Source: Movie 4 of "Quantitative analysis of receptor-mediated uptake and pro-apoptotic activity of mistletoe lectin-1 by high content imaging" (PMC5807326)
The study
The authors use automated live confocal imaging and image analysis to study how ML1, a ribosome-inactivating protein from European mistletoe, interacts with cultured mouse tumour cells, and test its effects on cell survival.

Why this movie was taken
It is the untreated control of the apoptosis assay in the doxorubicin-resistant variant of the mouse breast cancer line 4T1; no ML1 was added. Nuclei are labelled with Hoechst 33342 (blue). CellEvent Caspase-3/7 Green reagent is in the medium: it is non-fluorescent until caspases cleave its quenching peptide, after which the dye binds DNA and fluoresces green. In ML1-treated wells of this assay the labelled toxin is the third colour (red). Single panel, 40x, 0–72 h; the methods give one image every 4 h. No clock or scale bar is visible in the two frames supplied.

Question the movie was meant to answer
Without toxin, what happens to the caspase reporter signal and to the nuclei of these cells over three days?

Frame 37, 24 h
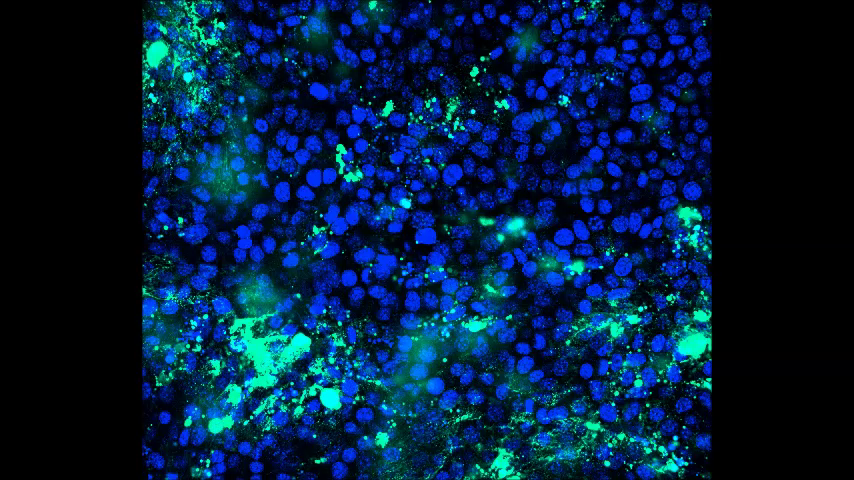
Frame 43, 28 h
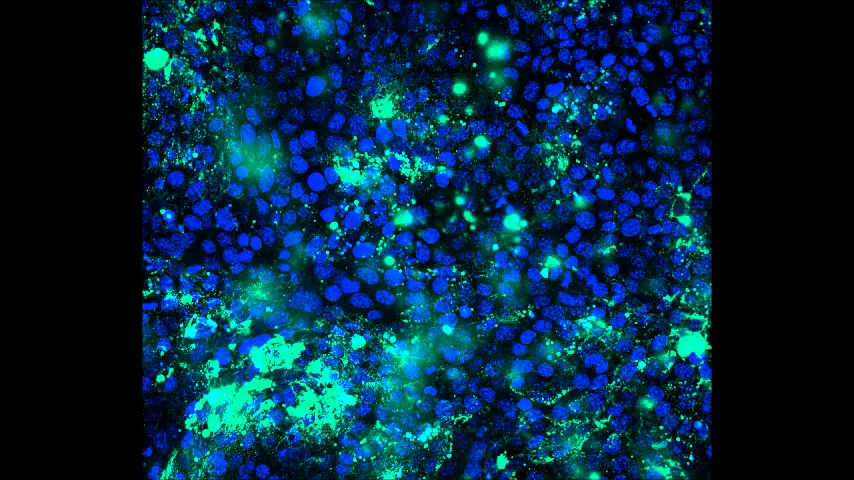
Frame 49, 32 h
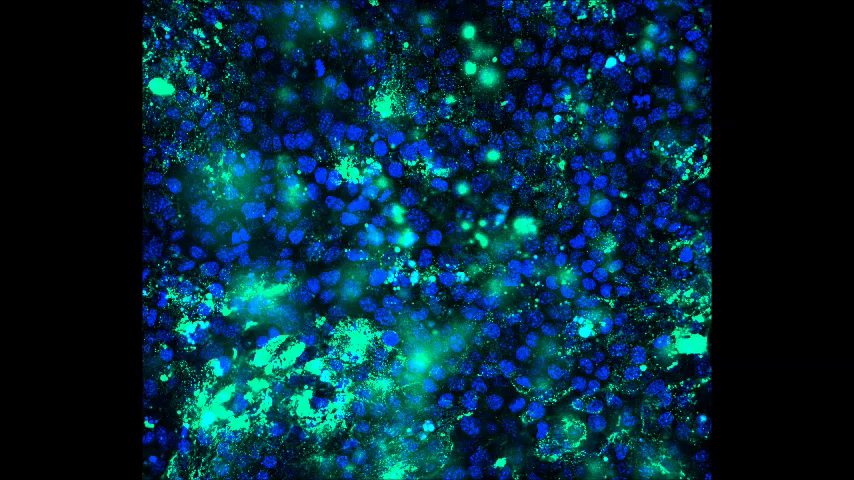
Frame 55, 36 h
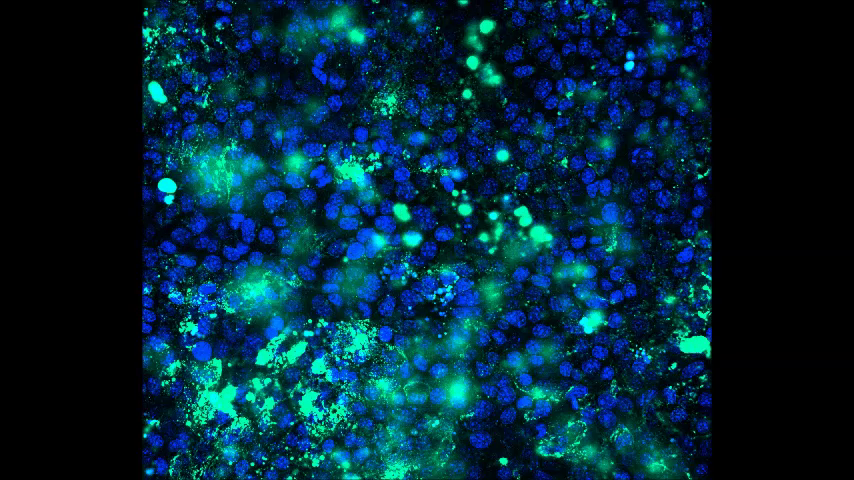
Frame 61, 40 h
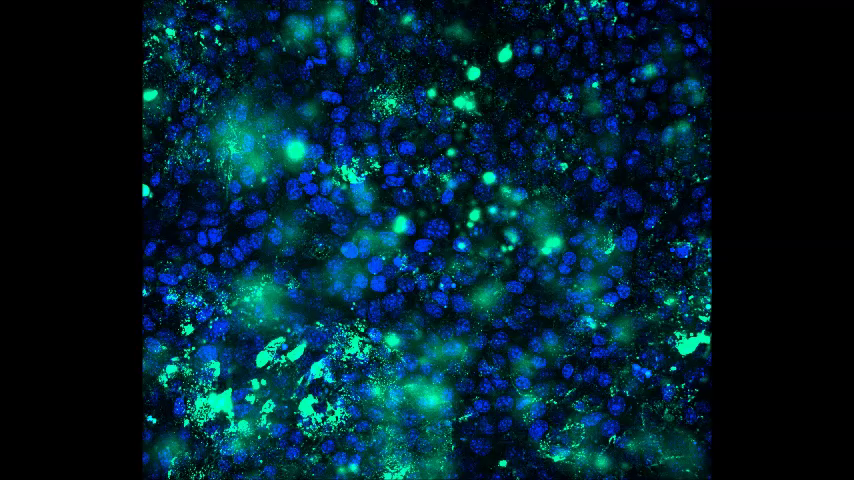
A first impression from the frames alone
Spread, granular, substrate-fixed remains may be footprints left by dying adherent cells, not just spilled DNA. Seen: from 28-32 h several CellEvent patches are broad and flat-looking, with a denser core and a halo of fine grains reaching one to two nuclear widths. They stay in focus and in place for 40 h or more while nuclei rearrange around them. Known: detaching apoptotic cells can leave membrane tracks and vesicles stuck to the substrate, and neighbours can later take these up. Inference: some patches may be adhesive footprints carrying cleaved dye or DNA fragments. That would explain their anchoring, spread-cell size and slow erosion better than free chromatin. The notes considered only lysed corpses and debris.

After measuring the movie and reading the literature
Dead-cell remains stay put among moving cells
In one untreated layer of mouse breast cancer cells, five of five measured patches lit by a cell-death dye kept their position for about a day while nearby nuclei rearranged more, but whether they are footprints left by dying cells or stuck corpses could not be tested.

When an adherent cell dies it rounds up and pulls away, and part of it can stay on the dish. The first reader asked whether broad granular patches in an untreated culture of doxorubicin-resistant 4T1 cells are such footprints. The decisive tests are absent: there is no z-stack, membrane dye, DNase or brightfield for this well, and none of the five patches measured could be followed from a rounding cell. The footprint claim is therefore untested.

What is seen is narrower. The movie holds 19 real images, 4 h apart. Patches appear at 20-28 h at the three named sites, at lower right and at upper left. In 5 of 5 regions the grain pattern moves only by the same few pixels, as stage jitter would, and at 60 h it still beats the largest mismatched match. Against each region's own nuclear signal, only 3 of 5 pass at 60 h; by 72 h only the lower-left mass does so against the mismatched null. Persistence of '40 h or more' is not shown.

Over 4 h steps grain windows match their own place at 0.49-0.83, nuclei at 0.24-0.46. The contrast is partial: 31-50% of grain windows fall below 0.5, some nuclei stay, and the stage correction came from the patches. The simplest inference is anchoring to the dish or matrix, but depth is unknown.

For a footprint share: anchoring, cell-edge strings in one region, and radial fibres around one dying cell in the CT26 toxin movie. Against: those fibres are only faintly green while patches saturate; the one patch profiled at onset starts compact at 24 h and spreads by 28 h; the lower-left mass spans several cells; and published footprints lack Hoechst-stained DNA. The blue/green ratio does not separate patches from apoptotic bodies, so chromatin is not excluded. Erosion is confounded because Hoechst fades too. The other movies do not establish a repeat: one deposit in movie 3 by eye, and none in movie 2.

I favour remains of dead cells held in place, mostly corpses and fragments, with a possible footprint share (0.35).

The source paper does not describe the patches in the passages read; Fig 8C gives only a percentage, and the authors blame raised caspases or nonspecific proteases. The general phenomenon was published in 2025 as the 'footprint of death'. What is left is one field with day-long CellEvent-bright remains. A z-stack with a membrane dye, then DNase, would decide.

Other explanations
1. Flattened or lysed corpses and apoptotic bodies trapped between or under neighbours, no footprint needed (0.5). For: saturated cores, compact start (1 of 1 profiled), multicellular size, beads in movie 3. Against: cell-edge outlines in 1 region. Not excluded. 
2. Spilled chromatin as main component (0.12). For: the dye binds DNA. Weakly against: starburst blue/green 0.74-0.78 at 28-48 h, near the pure-green lower envelope of about 0.62-0.70. But lower-left and lacy grains reach 0.78-0.91 and whole blobs overlap them (0.76-0.77 median), so the ratio does not separate patches from apoptotic bodies. Not excluded. 
3. Debris engulfed by neighbours (0.08). Against: it should travel with cells; but 22-46% of nuclei also keep place over 4 h, so slow cells carrying debris are not excluded for every patch. 
4. Debris on top of the layer: disfavoured by shared shifts, untested without z. 
5. Migration remnants of living cells: possible for outlines, untested. 
6. Repeated frames or display artefact: rejected; agreement spans distinct images.

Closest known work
PMC12528690 (opened by passages; Nat Commun 2025, 'footprint of death'): retracting apoptotic cells leave membrane-encased, F-actin-rich material anchored to the substrate, rounding into about 2 um vesicles; about 80-99% of apoptotic A431, HUVEC, MEF and HeLa cells do so; not readily displaced by trypsin/EDTA; engulfed by macrophages. Same: substrate-held remains at sites of adherent-cell death. Differs: membrane and PtdSer dyes, hours rather than days, no Hoechst-stained DNA in footprints; no CellEvent or 4T1 result in the passages read. What is left as new: only that CellEvent-bright granular patches of untested make-up keep place for about a day in one untreated, confluent 4T1-Res field. 
Leads, abstracts only, not opened: PMC13068050 (4T1 is migrasome-high), PMC7617726 (migrasome review).

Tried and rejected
Nuclear displacement by best template match (median 5.1-9.5 px per 4 h): no null and can match the wrong nucleus; replaced by same-place matching with a null. Blue/green ratio as a DNA test: does not separate patches from apoptotic bodies. Red-green fine correlation in movie 3: deposit area 0.34-0.50 vs whole field 0.30-0.43, no evidence of membrane in deposits. Green fibres in movie 1: faint in green. 'Fixed for 40 h or more': texture falls to null earlier in 4 of 5 regions. Size-matched null for the small regions and an onset profile of the other four patches were not run. Checks failed; 16 ran in part.

